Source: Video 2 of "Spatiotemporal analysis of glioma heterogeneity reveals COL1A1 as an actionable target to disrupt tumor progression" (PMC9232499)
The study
The authors examine how cells are arranged and how they move inside high-grade gliomas, using tissue sections, gene expression, living tumour slices and imaging in live mice.

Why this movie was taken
It is one of four movies (1 to 4) of the tumour core in living brain slices. Mouse NPA glioma cells (activated NRAS-G12V with knockdown of P53 and Atrx) expressing GFP were implanted in the brains of C57BL/6 mice. About 19 days later the brain was cut into 300 µm slices, kept alive on culture inserts at 37 °C, and filmed on a laser scanning confocal microscope. Green is GFP and marks tumour cells; other cells are not labelled. There is one panel, with black bars at the sides. No treatment is described for this movie. Images were taken every 10 min for 293 cycles, about 49 h. No clock or scale bar is visible in the frames shown. The text does not say which part of the core this field is.

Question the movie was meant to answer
Do glioma cells inside the tumour core move, and if so, how do their speed and direction compare between neighbouring cells and between areas of the field?

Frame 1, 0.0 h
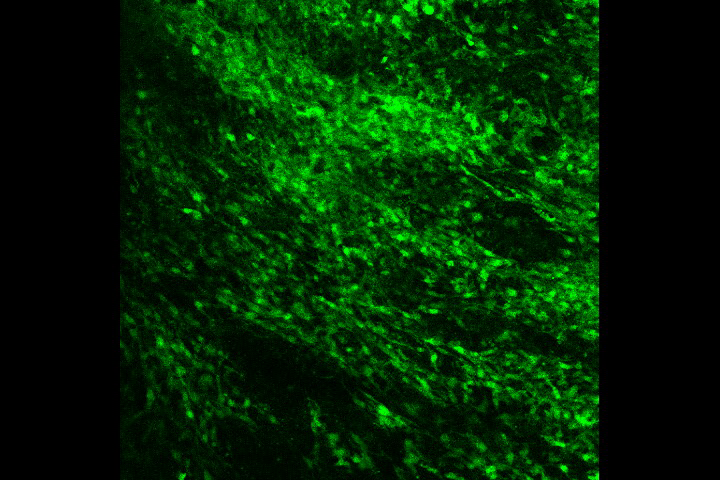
The tumour core is a crowded community of NPA glioma cells, carrying GFP, mixed with cells that carry no label: in gliomas generally, these are vessel cells, macrophages and microglia, astrocytes and surviving neurons. NRAS-G12V keeps growth signalling switched on, while loss of P53 and Atrx weakens cell-cycle checkpoints and genome maintenance. Glioma cells in other work crawl by extending a leading process and pulling the body after it with actomyosin, often along vessels, fibres or neighbouring cells. The slice keeps this architecture alive without blood flow, so the experiment can ask whether core cells travel, and whether neighbours share speed and heading.

At the start the core is already uneven. Tumour cells pack into a dense band whose individual outlines merge, while beside it many spindle-shaped cells lie nearly parallel in oblique streams. Elsewhere cells are rounder and show no common axis. GFP-poor areas interrupt the population; they may hold unlabelled tissue, vessels, necrosis or tumour cells out of focus. In the close-up, long thin processes and elongated cells run along the border of one such area, suggesting that it guides or confines them.

Alignment shows a shared axis, but a single frame cannot reveal movement or which way along that axis cells would go.

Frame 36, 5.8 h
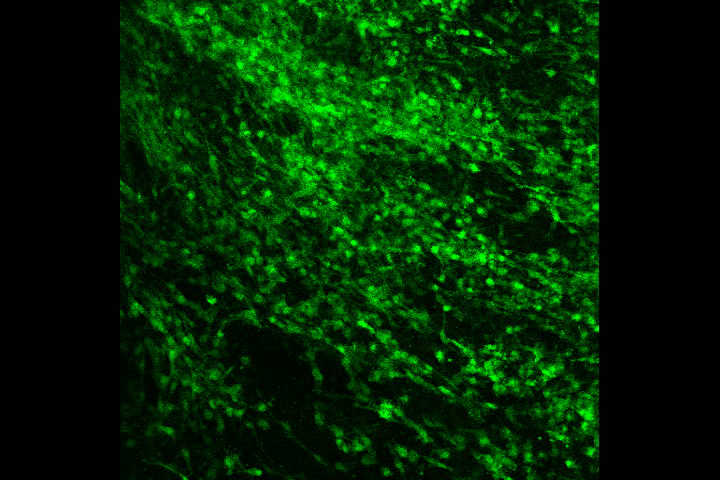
The tumour core is changing its membership while keeping its architecture: many glioma cells shift or change shape within hours, yet the dense band and the larger GFP-poor areas stay roughly where they were. Most of the field also creeps in one common direction, by about one cell diameter over the interval, which slice settling could explain. A bright cluster beside the lower GFP-poor area and a compact group within the band move no further than that, while cells around them rearrange. Neighbours therefore differ in motility, perhaps through adhesion or crowding.

Order also changes locally. Some of the lower oblique stream gives way to rounder, less aligned cells, while elongated cells become clearer beyond the band's left flank. The clearest single event is inside the lower GFP-poor area. A cell that has been there from the start puts out several short processes at about 4.5 h, then one long process that reaches the area's upper border by about 5.5 h, and by 5.8 h its body has begun to follow. It was probably testing several directions before one foothold held. The area is therefore a space that cells can cross, not a complete barrier. Shared heading and net active flow remain unproven.

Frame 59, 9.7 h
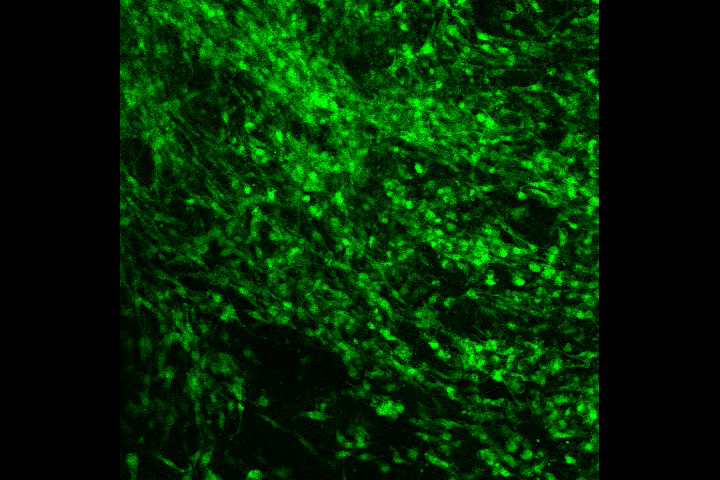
Motility is uneven among the glioma cells: individuals travel several cell diameters within an hour while some groups hold their place. Just above the dense band, one bright cell is rounded at 6.5 h, then spindle-shaped with a process toward the upper right by 6.8 h. Its body stays almost still until 7.7 h, then follows the process for about four cell diameters in half an hour, and stalls from about 8.5 h with a long process still extended. That stop-and-go sequence fits leading-process migration with actomyosin pulling the body.

The cell I saw reaching across the lower GFP-poor area does the same: its body moves along its process and merges into the upper border by about 6.5 h, leaving only a short tail in the open space, so it crossed the area.

Left of the band, elongated cells increasingly replace rounder ones and share an oblique axis, perhaps through contact guidance; their heading is still unclear. The compact group in the band and the cluster by the lower GFP-poor area stay anchored. In the band's right part, a rounded cell is joined by 8.7–9.0 h by a neighbour that already lay beside it at 7.8 h, so this is two cells coming into contact and not a division.

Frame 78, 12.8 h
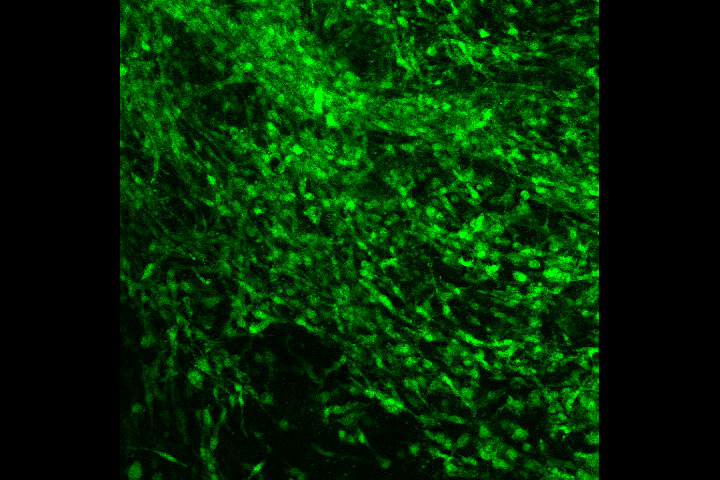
The core's anchored groups are beginning to loosen while the tissue around them realigns and closes in. The cluster beside the lower GFP-poor area, compact at 9.7 h, is drawn out by 11.3–12.3 h and now lies among spindle-shaped cells, so my "anchored" label held only for a few hours. The bright group in the dense band keeps its place but separates into distinct bodies by 12.8 h, probably through weakened contacts or cells turning over within it. The right-hand GFP-poor area, still open at about 8 h, shrinks to a few slits by 12.8 h as cells and thin processes move in from its edges, though cells coming into focus could contribute.

In the band's right arm, elongated, nearly parallel cells become clear from about 11.3 h where outlines had been rounded or merged, suggesting shared guidance or crowding. Below it, one cell crosses against that axis: it has a process pointing down by 10.8 h, its body thickens into that process by 11.7 h, then runs down it between 12.0 and 12.3 h, leaving a thin trailing strand. It stops against a rounded cell that was already there at 11.8 h, so contact with a neighbour may have halted it. Cells also re-enter the upper part of the lower GFP-poor area. Neighbours evidently need not share a heading.

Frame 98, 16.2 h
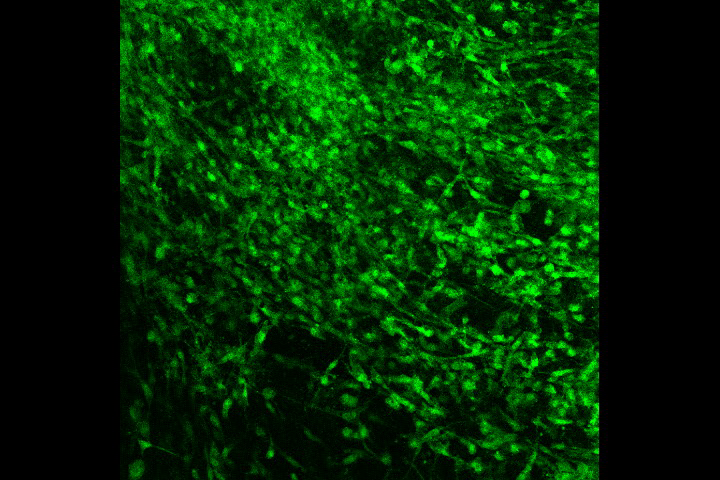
Glioma cells in the core's right-hand part are opening and then re-entering a space among themselves. A GFP-poor gap becomes clear there by about 14.0–14.5 h, with long thin processes running along its lower edge. By 15.7–16.2 h, dim, broad or bent cell bodies lie inside it while curved strands still follow that edge. Cells probably pull away along a shared track before others enter from the side or below, though a focal shift could also reveal an unlabelled structure. Higher up, a rounded cell holds its place throughout while a second small gap reopens beside it from about 15.3 h, where the original right-hand GFP-poor area had closed. Spaces in this core therefore open and close within hours.

The clearest displacement comes from a sparse lower corner: a spindle cell creeps only slightly until about 15.2 h, then its body advances away from the lower GFP-poor area by about two cell diameters in an hour, leaving a long process behind. Its large rounded neighbour barely moves, so this is not local drift. The dense band's right arm separates into distinct cells, and the band's bright group is no longer compact, extending its earlier loosening.

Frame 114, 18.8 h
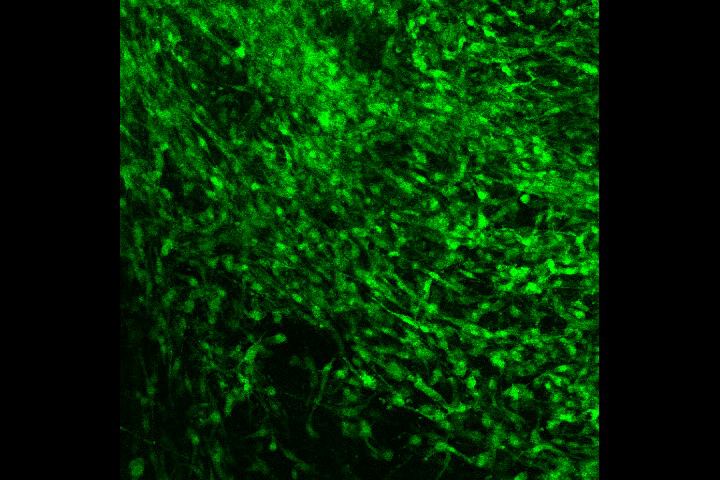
Single glioma cells are travelling on their own headings through an otherwise crowded core. Beside the right-hand gap, one cell first sends a thin process downward across the local stream, with its body almost still until about 17.5 h; the body then follows by 18.8 h. That order fits the leading-process crawling suspected earlier, probably with actomyosin pulling the body forward. The gap itself empties by 17.0 h and fills again with dim cells from about 18 h, so the re-entry I described at 16.2 h was transient. Cells moving in and out of focus could contribute.

At the lower GFP-poor area, a process arches along the upper border by 17.0 h, linking a bright body on the border to the bundle of cells at the area's left side. Between 16.8 and 17.5 h that body slides along the arch by about three cell diameters, rounds up, then creeps on toward the bundle. The cell is using the edge as a track, or being reeled in along its own process. Another cell stretches deeper into the interior. The lower-corner spindle cell keeps its outward heading and leaves the field after 18.3 h, while its large rounded neighbour stays put. Neighbours clearly differ in speed.

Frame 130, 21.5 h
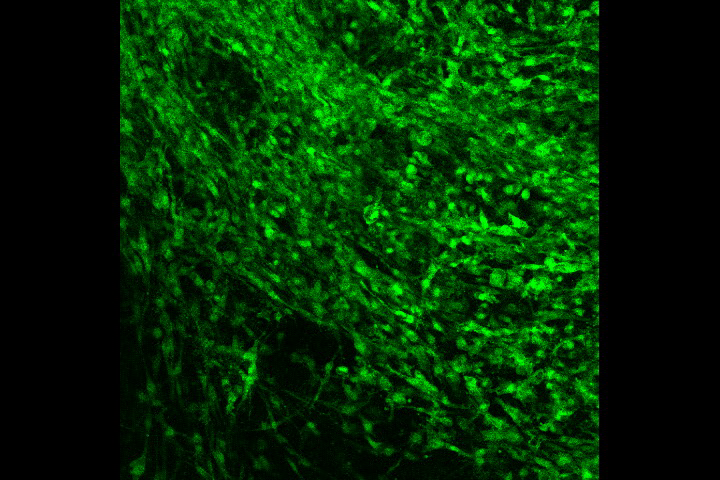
Glioma cells in the right-hand part of the core turn as they travel, while a close neighbour stays put. Beside the small gap there, a bright rounded cell with branched processes is clear at 19.7 h and stays until about 20.3 h. It moves down past the gap by 20.7 h, then turns inward along its lower edge, and by 21.5 h is drawn out above an elongated cell of the stream, with its tip pointing back up and inward. Probing and then following aligned neighbours would explain that turn. The rounded cell above the gap hardly moves, so local drift is unlikely.

A spindle cell still lies across the local stream. After its earlier downward course its body shifts back up and to the right, only slightly, after 19.7 h, so polarity alone does not mean fast travel.

The cell that slid along the upper border of the lower GFP-poor area continues the same way and merges with the bundle at the area's left side by about 20.5 h. Elongated cells now line that side, while thin processes cross the lower part, supporting an edge that guides but does not exclude. Nearer the band, one cell becomes ring-like and irregular at 21.5 h, perhaps swelling or dying.

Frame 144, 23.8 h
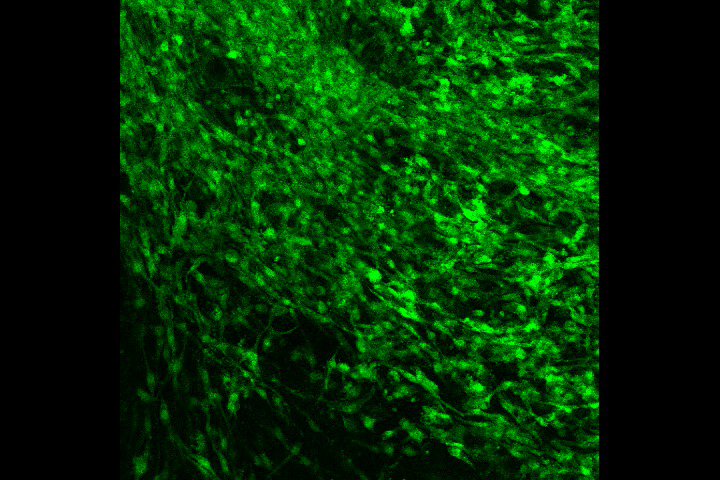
Glioma cells in the core are gathering, dispersing and probably dying within the same few hours. In the right-hand part, two bright cells stand apart until about 21.8 h. The outer one then moves back along the stream toward the other, and by 22.7 h they share a bright mass with a process pointing up and left. That mass has shifted the same way by 23.8 h, probably following the process, while the rounded cell above the gap still does not move. They probably adhere, although overlap in depth could look similar.

At the left side of the lower GFP-poor area, a long process leads away from the cluster at 21.8 h. A body lies further along it by 22.3 h and keeps going down and outward, while the rest of the cluster stays.

The ring-like cell breaks into a rosette of fragments from 21.8 h and fades to a few specks, which supports death, probably apoptosis. Cell loss may therefore free space for neighbours.

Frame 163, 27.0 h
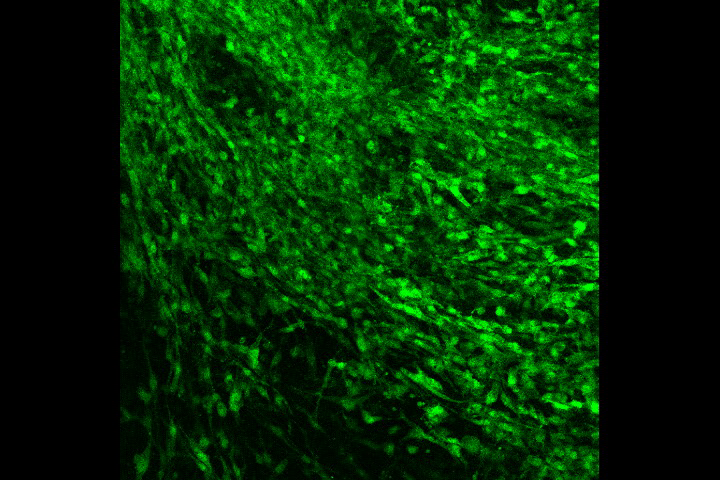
Glioma cells that had gathered in the right-hand part of the core disperse again, so the adhesion I suggested at 23.8 h was brief, or was partly overlap in depth. One elongated cell separates from the mass by 24.9 h, moves up and left until about 25.4 h, then slows. It keeps processes at both ends, probably with forward pull balanced by rear attachment. The rounded cell above the gap holds its place.

The spindle cell that lay across the stream is now travelling. Having extended a process up and outward, it follows with its body for about two cell diameters between 23.8 and 24.8 h, then stops among the stream cells, still elongated, and holds there until about 26 h. Its course is opposite to the downward crossing it made earlier, so a single cell can reverse its polarity within hours.

In the lower GFP-poor area, another cell lengthens its downward process while its body stays put, so probing does not guarantee immediate travel. Beside the upper GFP-poor area, long parallel cells become clearer and the area darkens. This suggests edge guidance, though a focal shift could contribute. The dead cell's specks linger, so clearance is slow.

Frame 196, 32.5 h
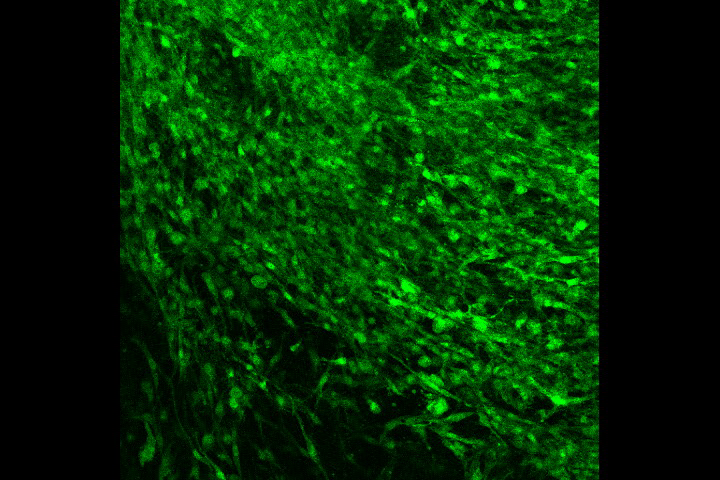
Glioma cells in the right-hand stream are remodelling their processes more than they travel. A small rounded body sits in a narrow gap until 29.7 h and is gone by 30.7 h. A cell at the gap's lower edge then puts out branched processes, one of which arches across the gap by 32.5 h while its body stays at the edge, probably testing for footholds. To the right, a spindle cell shortens by 30.7 h and rounds up by 31.7 h. It remains one body with a long strand at 32.5 h, which fits retraction and regrowth better than division. Lower down, a cell keeps its place with processes in different directions, perhaps because their pulls oppose each other.

In the lower GFP-poor area, the probing cell finally moves: between 28.0 and 28.8 h its body slides off the neighbour it had been touching and advances by one to two cell diameters along the process it had held out for hours, then stops as a spindle. The neighbour stays where it was, so long probing did lead to travel here.

The left flank loses its long parallel cells to rounder outlines, and the upper GFP-poor area partly fills, mostly after 30.7 h. This change is broad enough that a focal shift could explain much of it.

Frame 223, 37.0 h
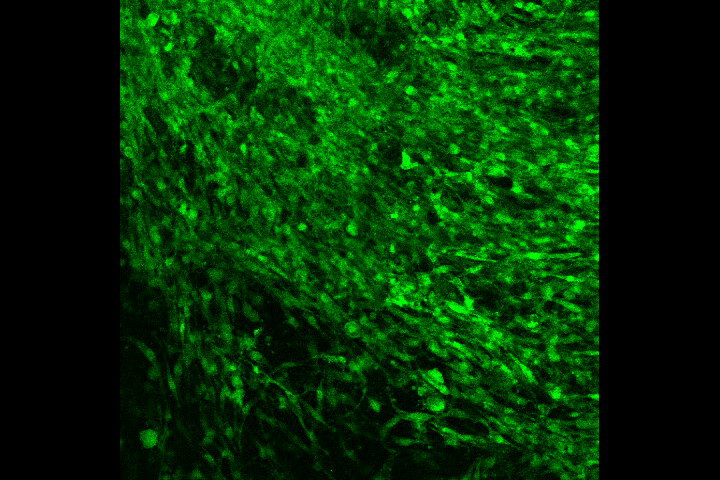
Glioma cells sharing one axis in the right-hand stream still travel independently. One spindle cell holds still until 34.7 h; its body then glides inward, toward the dense band, by 37.0 h, leaving a long process behind, while a nearly parallel spindle just below barely moves. That late surge probably reflects actomyosin pulling the cell body forward along a path its neighbour does not use. The bright cell at the gap's edge keeps its arching process until about 34.3 h, then lets it thin away. Meanwhile a thicker process pointing up toward the stream fills with cell body, and by 36.7 h the mass has shifted one to two cell diameters along it, unless two touching cells overlap there. That probe was abandoned and another was followed.

In the sparse lower-left corner, a large elongated cell rounds up by about 34.7 h and stays single, so division is not shown. Past it, a slim spindle cell glides inward along a long pre-existing strand, covering about five cell diameters between 33.8 and 36.0 h, so strands can serve as tracks. Cells and curved processes increasingly ring openings in the lower GFP-poor area, again suggesting edge guidance.

The left flank regains oblique elongated cells and the upper GFP-poor area darkens again, making the loss of order at 32.5 h temporary, or partly focal.

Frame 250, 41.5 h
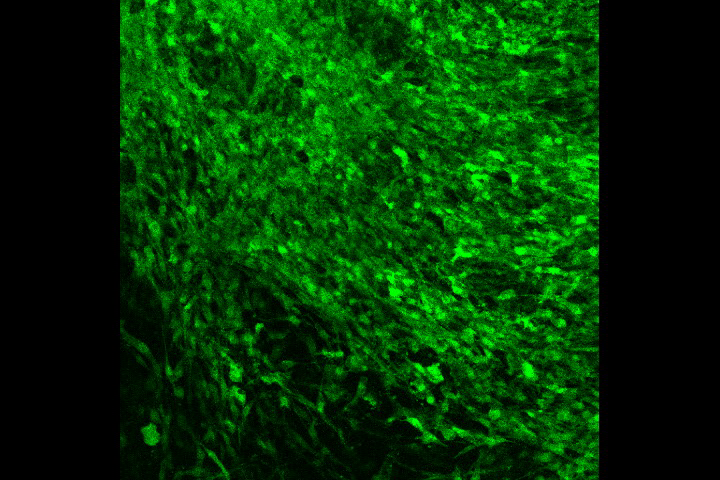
Glioma cells in the right-hand stream are stopping and re-probing more than travelling. The spindle cell that surged inward rests with its long process behind it until about 39.8 h, then shifts a further one to two cell diameters inward by 40.5 h and stops again. Nearer the band, a second spindle on the same axis grows a beaded, branched process obliquely downward from about 38.7 h and shortens toward it, ending as a compact body at 41.5 h with that branch still extended. It is probably seeking a new foothold, although some beads could be debris. In the gap below, a dim rounded body appears by 38.5 h, is linked to the gap's outer edge by a process from about 39.0 h, briefly sends out an arch at about 40.4 h, and is still there, flatter, at 41.5 h. The cell at the gap's inner edge shortens almost in place.

Beside the lower GFP-poor area, one of two bright bodies dims from about 40.0 h to a granular, ring-like remnant while its neighbour persists, and a smaller body nearby breaks into specks by 41.3 h. That suggests further deaths, less clearly than the earlier rosette. A curved process follows that opening's edge until 40.7 h, then disappears.

The rounded lower-left cell remains single after nearly 7 h and becomes lobed, making ordinary mitosis unlikely; stress or blebbing is possible.

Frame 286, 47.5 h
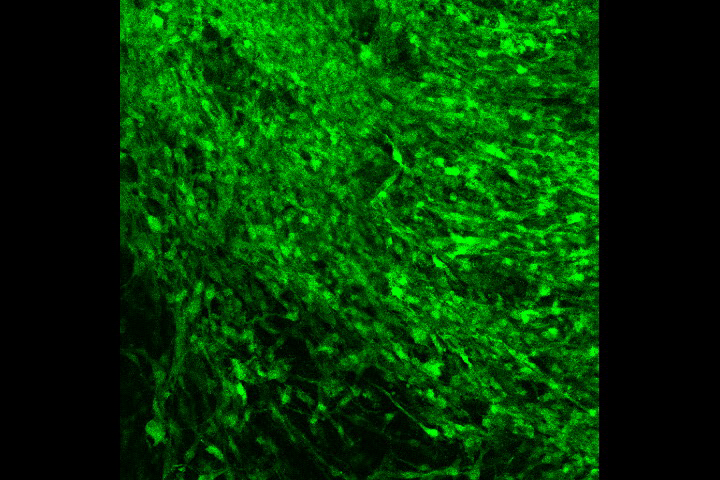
Glioma cells bordering the right-hand gap are polarising again, but only some of them travel. A cell at the gap's inner edge holds still until about 42.5 h, then creeps up and inward and ends with a long process trailing behind, which fits slow rear detachment. A bright neighbour toward the band barely moves, so local drift is unlikely. Along the gap's upper edge, branched or compact cells give way from 44.5 h to bright, elongated ones sharing the stream's axis, while the gap stays open.

Further up, a compact cell becomes bipolar almost in place, and by 47.5 h a process bridges the space to the cell below, possibly adhesive contact.

In the lower GFP-poor area, one cell advances slightly outward until about 44.5 h, then stops; a long process toward the band becomes clear from 45.5 h.

The lower-left rounded cell loses its lobes by 43.5 h and later tapers at one end. That corrects my emphasis on stress: its rounding was probably a reversible pause.

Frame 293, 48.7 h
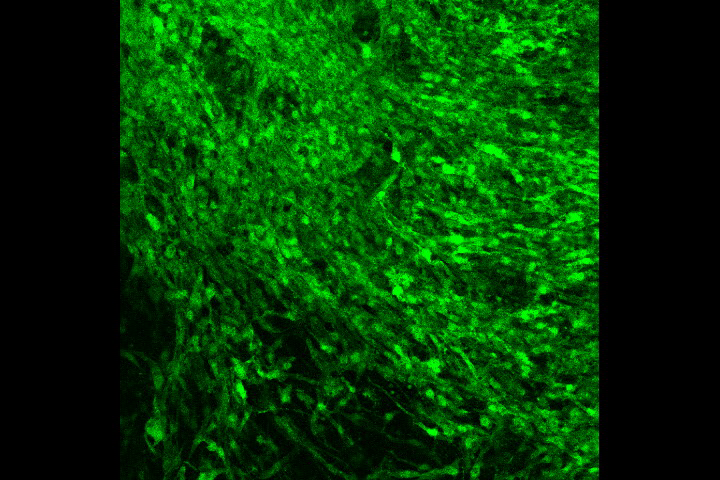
Glioma cells at the right-hand gap are still switching between rest and travel as the movie ends. The cell at the gap's inner edge keeps its body nearly still until about 47.9 h, then moves up and inward with growing speed and ends as a compact body with its process still behind. This extends the slow advance I described earlier, and probably reflects actomyosin contraction pulling the body along while the rear stays attached. Its bright neighbour toward the band again hardly moves.

Below the gap, a drawn-out spindle shortens into a compact body pointing down across the stream by 48.5 h, with little travel, perhaps reorienting.

Further up, the bipolar cell shortens its upper process and becomes compact, but the broad process from the cell below still reaches its lower tip at 48.7 h. Their contact therefore outlasts the change in shape, and it is probably adhesive, although overlap in depth could look similar. The rounded lower-left cell stays put. Broad strands look clearer in the lower GFP-poor area, though a focal shift could contribute.

Core cells therefore do move, intermittently, and a shared axis does not impose a shared speed or heading.

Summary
Glioma cells in this core form a crowded, partly aligned population in which individuals polarise, probe, travel and stop. At 0 h a dense band, oblique streams and several GFP-poor areas coexist. By 12.8 h the right-hand GFP-poor area has largely filled and packed groups are loosening; smaller gaps then open and close. Several cells extend a process before the body follows (5.5–6.5 h, 7.7–8.2 h, 17.5–18.8 h, 28.0–28.8 h), as expected if actomyosin pulls the body forward. Some reverse or abandon a probe (18.8–24.8 h, 34.3 h), or surge and stall (34.7–41.5 h). Brief gatherings disperse, and at least one cell probably dies (21.5–23.8 h).

By 37.0–48.7 h, GFP-labelled cells occupy more of the field: the fraction above one fixed brightness rises from about one half to four fifths. The left flank's axis has steepened by about 20°. The right-hand stream's alignment fell to a low near 15 h and recovered by about 27 h, while the dense band's declined. The lower GFP-poor area is crossed by cells and strands. Immigration, proliferation, stronger GFP signal, slice flattening or focal shift could each contribute, so growth is unproven. Crowding and guidance along edges or neighbours probably shape this order.

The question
The movie answers largely. Core cells clearly move, in bursts: one covers about four cell diameters in half an hour (7.7–8.2 h), while a rounded cell above the small gap stays within about one diameter from 11.5 to 26 h. Speeds differ between neighbours: a spindle surges inward at 34.7–37.0 h beside a nearly still parallel cell. Among bodies that could be followed for 2 h, median net speed is about 0.2 cell diameters per hour and one in ten exceeds 0.5; this misses the fastest bursts. The whole field also shares a slow creep, under 0.2 diameters per hour and slowing with time, which slice settling could explain. Beyond it, neighbouring cells correlate only weakly, and hardly at all past three diameters. In the right-hand stream, faster bodies move mainly along the axis but in both directions, about equally overall, mostly outward before 13 h and mostly inward after 37 h. That resembles a two-way stream more than a flock; in simulations, dense elongated cells also favour two-way streams (PMC7244185). Without a scale bar or depth information, I cannot give absolute speeds, and slow collective flow cannot be separated from settling.

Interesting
1. Cells travel along the edges of, and straight across, the lower GFP-poor area: one crosses it (5.5–6.5 h), one slides along its upper border into a bundle (16.8–20.5 h), and a spindle glides inward beside it along a strand (33.8–36.0 h). Vessels, matrix or other cells' processes may guide them. I am fairly confident of the movement, not the cause. Vessel and matrix labels, then integrin blockade in slices, would test it.

2. The large lower-left cell rounds up by about 34.7 h, stays single for hours, then tapers by the end. With P53 knocked down, it might have left mitosis without dividing and become polyploid; a pause after losing adhesion is equally possible. Confidence is low. A live histone reporter with a cell-cycle sensor would distinguish them.

3. The right-hand stream loses and regains its alignment while its cells stop, start and reverse independently. Crowding may align cells without coordinating migration. Confidence is moderate, because focus may change and automatic linking can swap cells. Three-dimensional nuclear tracking, comparing alignment with velocity correlation while inhibiting proliferation or myosin II, would test it.

